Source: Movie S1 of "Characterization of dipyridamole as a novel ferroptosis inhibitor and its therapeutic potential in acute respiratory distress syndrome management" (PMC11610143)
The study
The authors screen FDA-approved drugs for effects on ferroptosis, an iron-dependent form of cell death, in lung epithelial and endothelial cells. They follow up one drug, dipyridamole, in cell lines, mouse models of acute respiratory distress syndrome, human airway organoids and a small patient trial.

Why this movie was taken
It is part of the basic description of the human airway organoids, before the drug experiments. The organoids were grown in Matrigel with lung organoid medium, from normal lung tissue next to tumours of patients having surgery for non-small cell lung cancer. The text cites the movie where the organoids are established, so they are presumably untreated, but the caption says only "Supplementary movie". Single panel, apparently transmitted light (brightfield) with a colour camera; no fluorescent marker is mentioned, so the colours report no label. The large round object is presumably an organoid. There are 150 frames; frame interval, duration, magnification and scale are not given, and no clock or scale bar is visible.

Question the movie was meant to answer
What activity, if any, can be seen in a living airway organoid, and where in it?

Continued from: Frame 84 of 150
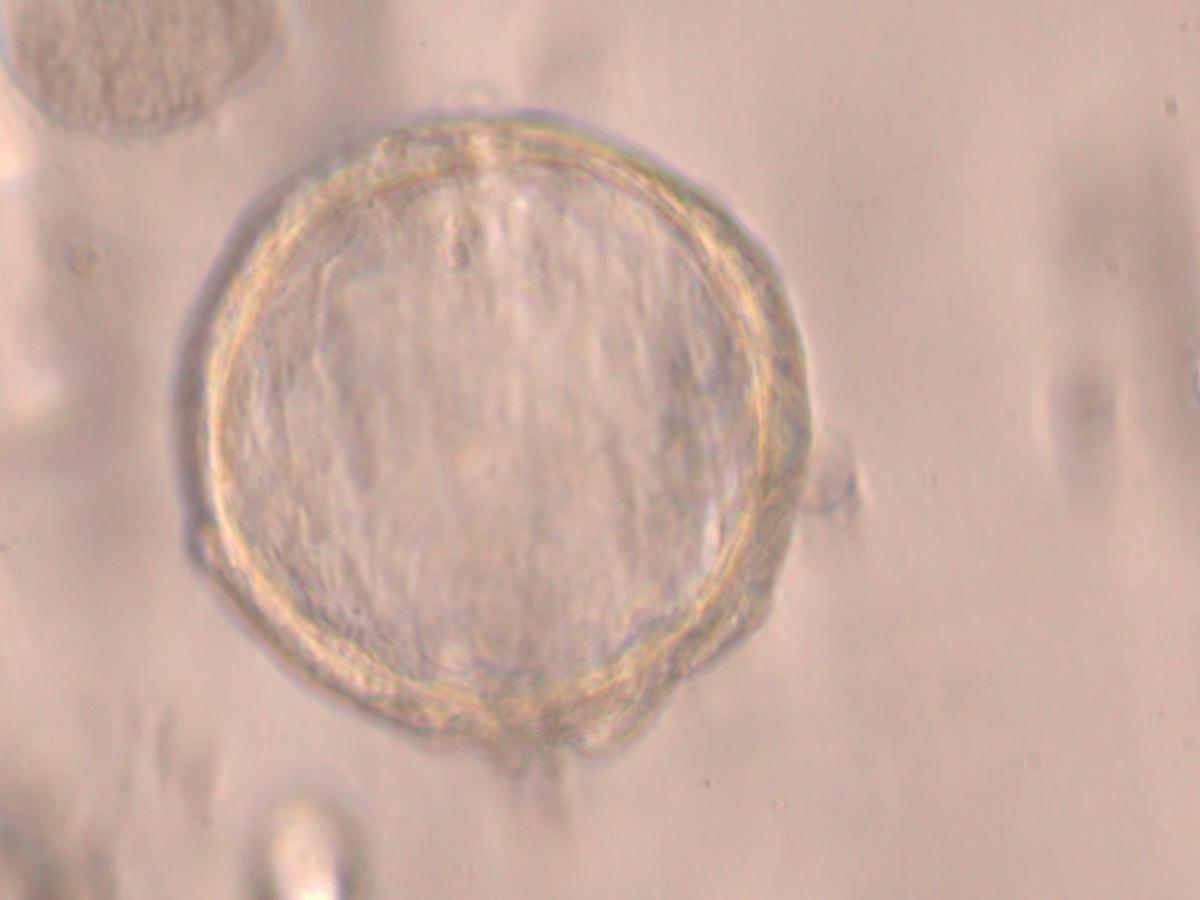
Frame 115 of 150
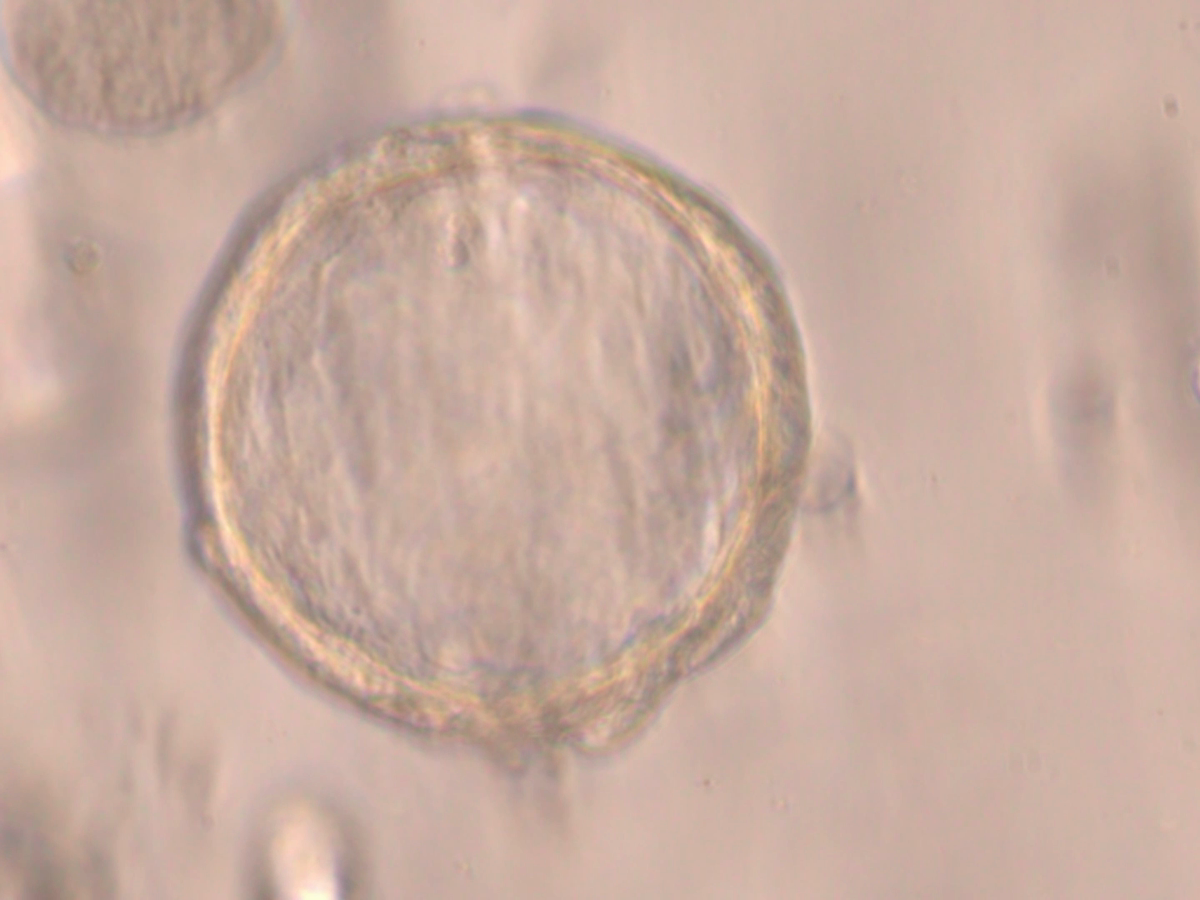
Ciliary beating continues, and its sites wax and wane separately. The small body beneath the upper wall rocks clearly again through most of this interval, while the tuft on the neighbouring inner edge appears to move least in its second half. A patch on one flank alternates in nearly every new image. Different rhythms at neighbouring sites fit separate ciliated cells or clusters whose beats are not locked together, although sampling by the camera also shapes these apparent cycles.

The body continues a slow creep relative to the wall, so beating cilia may be nudging it as well as shaking it; gentle drift of fluid or mucus could do the same. The kinked line does not move with it, so no general current is carrying material past the wall.

The lumen streaks run parallel to smears in the gel and in the neighbouring organoid, so their elongation may be partly optical. The wall keeps its thickness and smooth curve, and the outer bump has neither grown into a bud nor been shed.

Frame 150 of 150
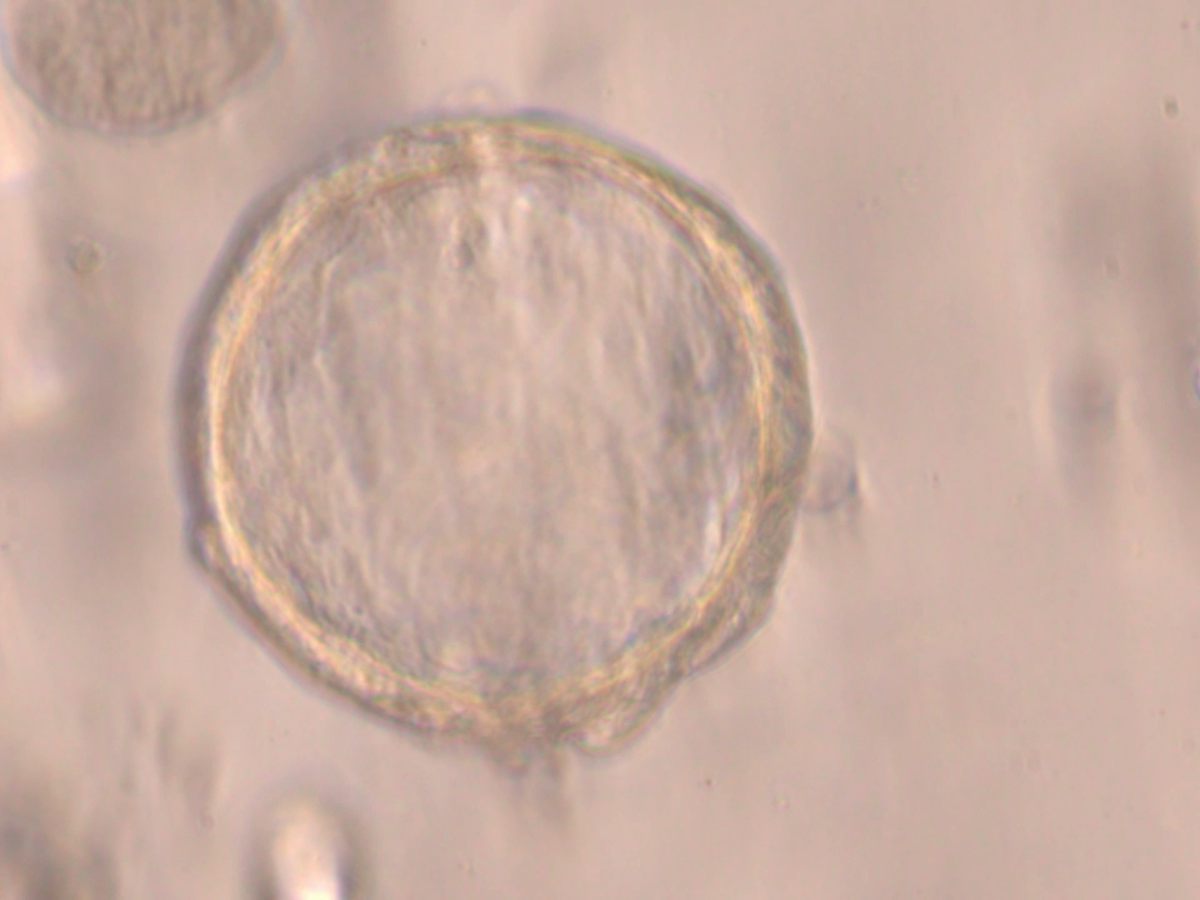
The organoid ends the recording as an intact, inflated cyst whose lumen side is still beating. The tuft on the inner edge of the upper wall swings strongly again over the last 15-20 frames. The small body beside it is nearly still around frames 120-131, then resumes rocking. Its place has continued to creep along the wall; since the start it has moved by roughly one-twentieth of its own length and turned slightly.

The small shift of the whole scene carries wall, lumen texture, neighbouring organoid and gel together by the same amount, near and far. Pulling by this organoid would fade with distance, so that shared movement comes from outside and is separate from the local beating.

Wall, outer bump and kinked line keep their shape. If filming was near video rate, 150 frames last only seconds, too short for swelling, budding or cell turnover to show. Beating is identified by its place and rhythm, not by a label; faster, higher-magnification imaging or an acetylated tubulin stain would confirm ciliated cells and give the true frequency.

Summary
This human airway organoid is a hollow cyst whose epithelium beats at several fixed sites on its lumen side, almost certainly with motile cilia. The strongest site is beneath the upper wall. There, a tuft projecting from the inner edge changes its slant from image to image, and a small body beside it rocks between two positions. Weaker flicker marks patches near both flanks and at one stretch of the lower wall.

From frame 1 to 150 the epithelium keeps its outline, wall thickness and outer bulges, with no leak, budding, shedding or rotation; its radius is unchanged to about 0.1%. The small body slowly shifts and turns, by roughly one-twentieth of its length, while the kinked line and the grains along the lower wall stay put.

The whole scene also makes brief excursions, clearest around frames 20-25, 37-42, 54-57, 68-73 and 116-118. Neighbouring organoid and gel move equally, so these come from outside. The file repeats images: only about 83 of the 150 frames are distinct. Without a time scale, "stable" may mean only seconds.

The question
The movie shows activity: rapid, repeated, local motion at seven or more sites around the lumen, present from the first frames to the last. It lies inside the wall and is absent from its outer face, the gel and the neighbouring organoid, and it remains after the shared motion is removed. The sites wax and wane independently, which vibration, focus or illumination would not produce. Ciliary beating is the best explanation, and its position supports apical surfaces facing the lumen. In other airway organoids in expansion medium, a limited number of cells with beating cilia were also seen (PMC8647008).

The beat is undersampled: at the strongest sites successive distinct images often catch nearly opposite positions. The true frequency therefore cannot be read. I see no bulk current carrying lumen contents around, and no label confirms the cell type.

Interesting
1. The beating is patchy, and neighbouring sites have different apparent rhythms. Ciliated cells may be few and not coordinated, which would explain local shaking without circulation. Confidence in the patchiness is high, though out-of-focus cilia could be missed; lack of coordination is less certain because of undersampling. Imaging at 150 or more frames per second, then staining the same organoid for acetylated tubulin, would test both. The neighbouring organoid shows no flicker, but it is too defocused to compare fairly.

2. The small body beneath the upper wall rocks and creeps while the wall beside it is still. It is probably a shed cell or mucus clump held loosely near beating cilia. Slowing the cilia by cooling or a dynein inhibitor should stop the rocking. Hours of filming could show whether it joins a lasting swirl: healthy organoids with many ciliated cells showed a directional mucus spin over 4 hours (PMC8647008).

3. The wall is uneven: its lower part is thicker and folded, with an outer bulge, while one flank is thin and smooth. This could be local stratification, a basal-cell-rich growth zone or a budding site, or an oblique view of the wall. The asymmetry is fairly certain; its cause is not. A confocal stack with KRT5, Ki67 and E-cadherin staining, plus imaging over days, could test this.

